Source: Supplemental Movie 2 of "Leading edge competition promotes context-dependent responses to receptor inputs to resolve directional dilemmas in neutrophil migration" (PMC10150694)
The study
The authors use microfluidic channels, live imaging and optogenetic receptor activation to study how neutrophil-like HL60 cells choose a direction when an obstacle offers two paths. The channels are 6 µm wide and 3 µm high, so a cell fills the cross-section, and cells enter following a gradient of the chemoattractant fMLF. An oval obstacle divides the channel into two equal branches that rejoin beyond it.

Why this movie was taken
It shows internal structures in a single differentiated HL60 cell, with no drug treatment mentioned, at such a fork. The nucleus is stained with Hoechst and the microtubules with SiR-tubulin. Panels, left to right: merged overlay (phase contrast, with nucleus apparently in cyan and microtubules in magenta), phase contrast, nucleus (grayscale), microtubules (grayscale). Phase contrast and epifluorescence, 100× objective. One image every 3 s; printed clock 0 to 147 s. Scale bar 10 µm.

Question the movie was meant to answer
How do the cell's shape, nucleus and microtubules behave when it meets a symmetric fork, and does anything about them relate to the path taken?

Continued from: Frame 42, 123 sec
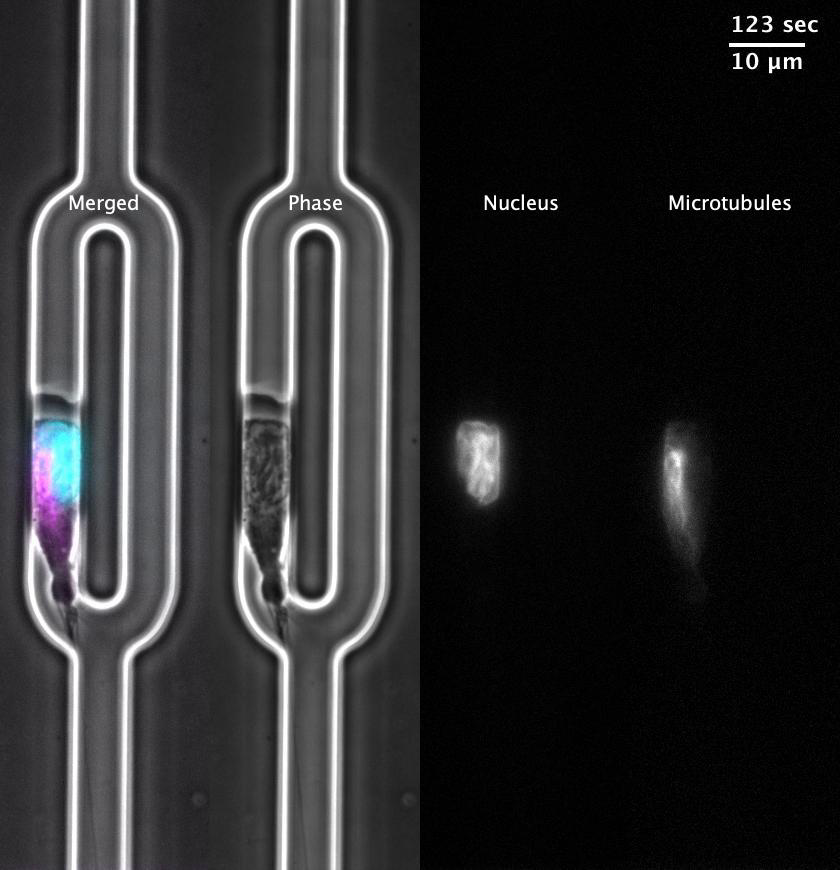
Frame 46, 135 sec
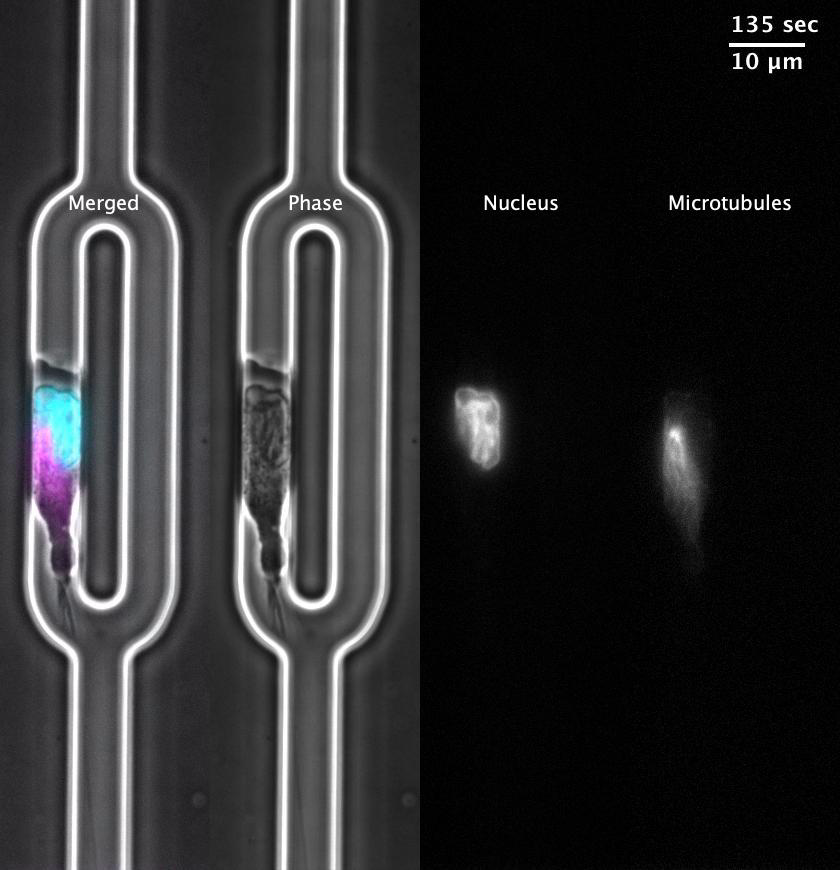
The cell keeps its single-front polarity and crawls steadily up the chosen branch. The front gains about 4 µm in 12 s (roughly 20 µm/min), with the tail knob only slightly slower. The inner side of the leading edge pauses and is notched at 132 s while the outer side pushes on, then mostly catches up by 135 s. Actin assembly is therefore probably patchy across even a settled front. Behind the knob, the trailing fibres lengthen from about 4 to 7 µm and splay while their far ends stay near the junction, supporting their identity as anchored retraction fibres.

The nucleus keeps its 11 µm length and moves slightly faster than the tail, but an outer lobe bulges from its front, showing that it remains deformable.

The probable centrosome advances only about 2.5 µm and slips to about 6 µm behind the nuclear tip, alongside mid-nucleus. The microtubule array fans rearward from it, and the front advances without visible microtubules. The nucleus is again moving ahead of the centrosome, though earlier reversals argue against a fixed order.

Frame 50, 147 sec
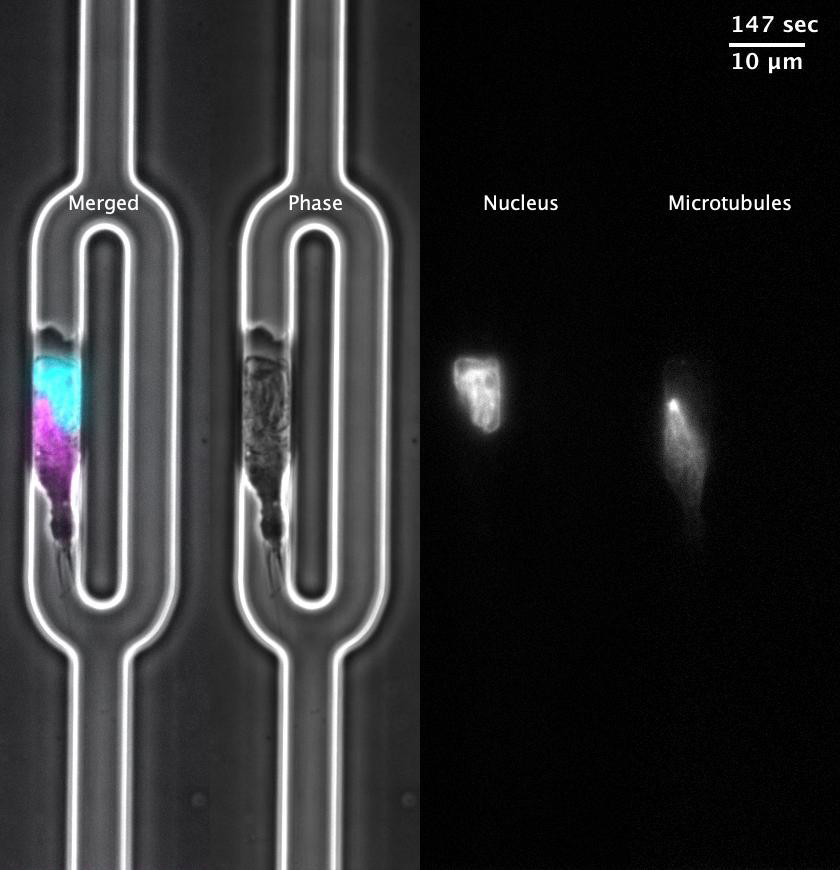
The cell holds its choice to the end of the movie, crawling as one polarized unit up the left branch. Front and tail knob each gain about 4 µm in 12 s (roughly 20 µm/min), keeping protrusion and retraction matched. The leading edge still fluctuates: its inner side lags, evens out at 144 s, then lags again. The retraction fibres now let go, their far ends moving about 5 µm forward after staying near the junction, probably as the last adhesions fail.

The nucleus shortens to about 10 µm as its rear outpaces its tip, and its outer lobe flattens. The probable centrosome matches the tip's advance, staying about 6 µm behind it, so its slippage has paused. The microtubule array bulges behind the nucleus, leaving the front visibly microtubule-free.

In this cell, the nucleus followed the choice. The centrosome's leftward lean preceded it, but one cell cannot separate cause from coincidence.

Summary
This HL60 cell chose a path by splitting one front into two and then withdrawing the loser. It entered the fork nucleus-first, with microtubules behind (0 s). The front widened, and the body compressed against the obstacle as the rear caught up (21–33 s). By 45 s two probably actin-rich fronts occupied the branches, and the nucleus was a bar about 14 µm wide.

The right front led at first, stalled by 54–60 s, and was overtaken by the left. The right side began lifting off its wall by 63–66 s; the arm then retracted, shrank to a thread by 99 s and was absorbed by about 102 s. The nucleus bent into a U, leaned first right and then left, and followed the winning arm. The winning edge advanced steadily at roughly 20 µm/min from about 72 s to 147 s, before and after the second arm was lost.

Neutrophil fronts are generally driven by Cdc42 and Rac, and rears by RhoA and myosin II [PMC8595366]. Actin and myosin were not labelled in this cell. In a companion movie of another cell, actin was brightest at the fronts, and myosin left the original tail and then rose in the losing arm, supporting the same reading here.

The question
The movie answers this partly. It clearly shows how the cell behaves: two fronts (45 s), competition (45–66 s), then retraction of one arm (66–102 s). The nucleus deforms, probably passively, and follows. It was centred at 45 s, leaned right at 48–57 s while the right front led, drew level at about 60 s as the left overtook, and was mostly in the left branch by 81 s.

The probable centrosome lay left of the midline from 0 s and moved further left by 45 s, before the left front's lead, so its position matches the path taken. However, microtubules never visibly reached either front, and one cell choosing between two branches could match by chance. In the companion movie of a nocodazole-treated cell, with no organized microtubule array visible, the cell still split, chose and retracted one arm. Two residual SiR-tubulin spots, of uncertain identity, lay on the side that lost. An organized array is therefore not strictly required for a choice; whether it biases the choice remains open.

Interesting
1. The early leader lost. The right front was ahead at 45 s but stalled before the left passed it, and the nucleus swung with the lead. Small leads may be reversible until one arm retracts. I am confident of the reversal, less so of its meaning. Tracking both arms in many cells, with Rac and RhoA biosensors, would test it.

2. The losing arm came to resemble a rear, with a neck and knob, within about 20 s, and few microtubules reached it. Microtubule-poor arms may activate RhoA, as in dendritic cells, where nocodazole leaves competing arms uncoordinated [PMC7265309]. The nocodazole-treated cell here still withdrew one arm, so microtubules cannot be the only cue. I am moderately confident of the association but unsure of cause. Comparing retraction timing across many nocodazole-treated cells, with or without a ROCK inhibitor, or locally activating RhoA in one arm would test it.

3. The centrosome moved from behind the nucleus to about 3 µm behind its tip (111 s), then slipped to about 6 µm (135–147 s). Nucleus-first order may be restored after a turn, perhaps by nuclear pushing. I am moderately confident of the positions but unsure of the mechanism, since centrosome placement varies among neutrophil studies [PMC9179490]. Disrupting LINC complexes or inhibiting dynein would test it.

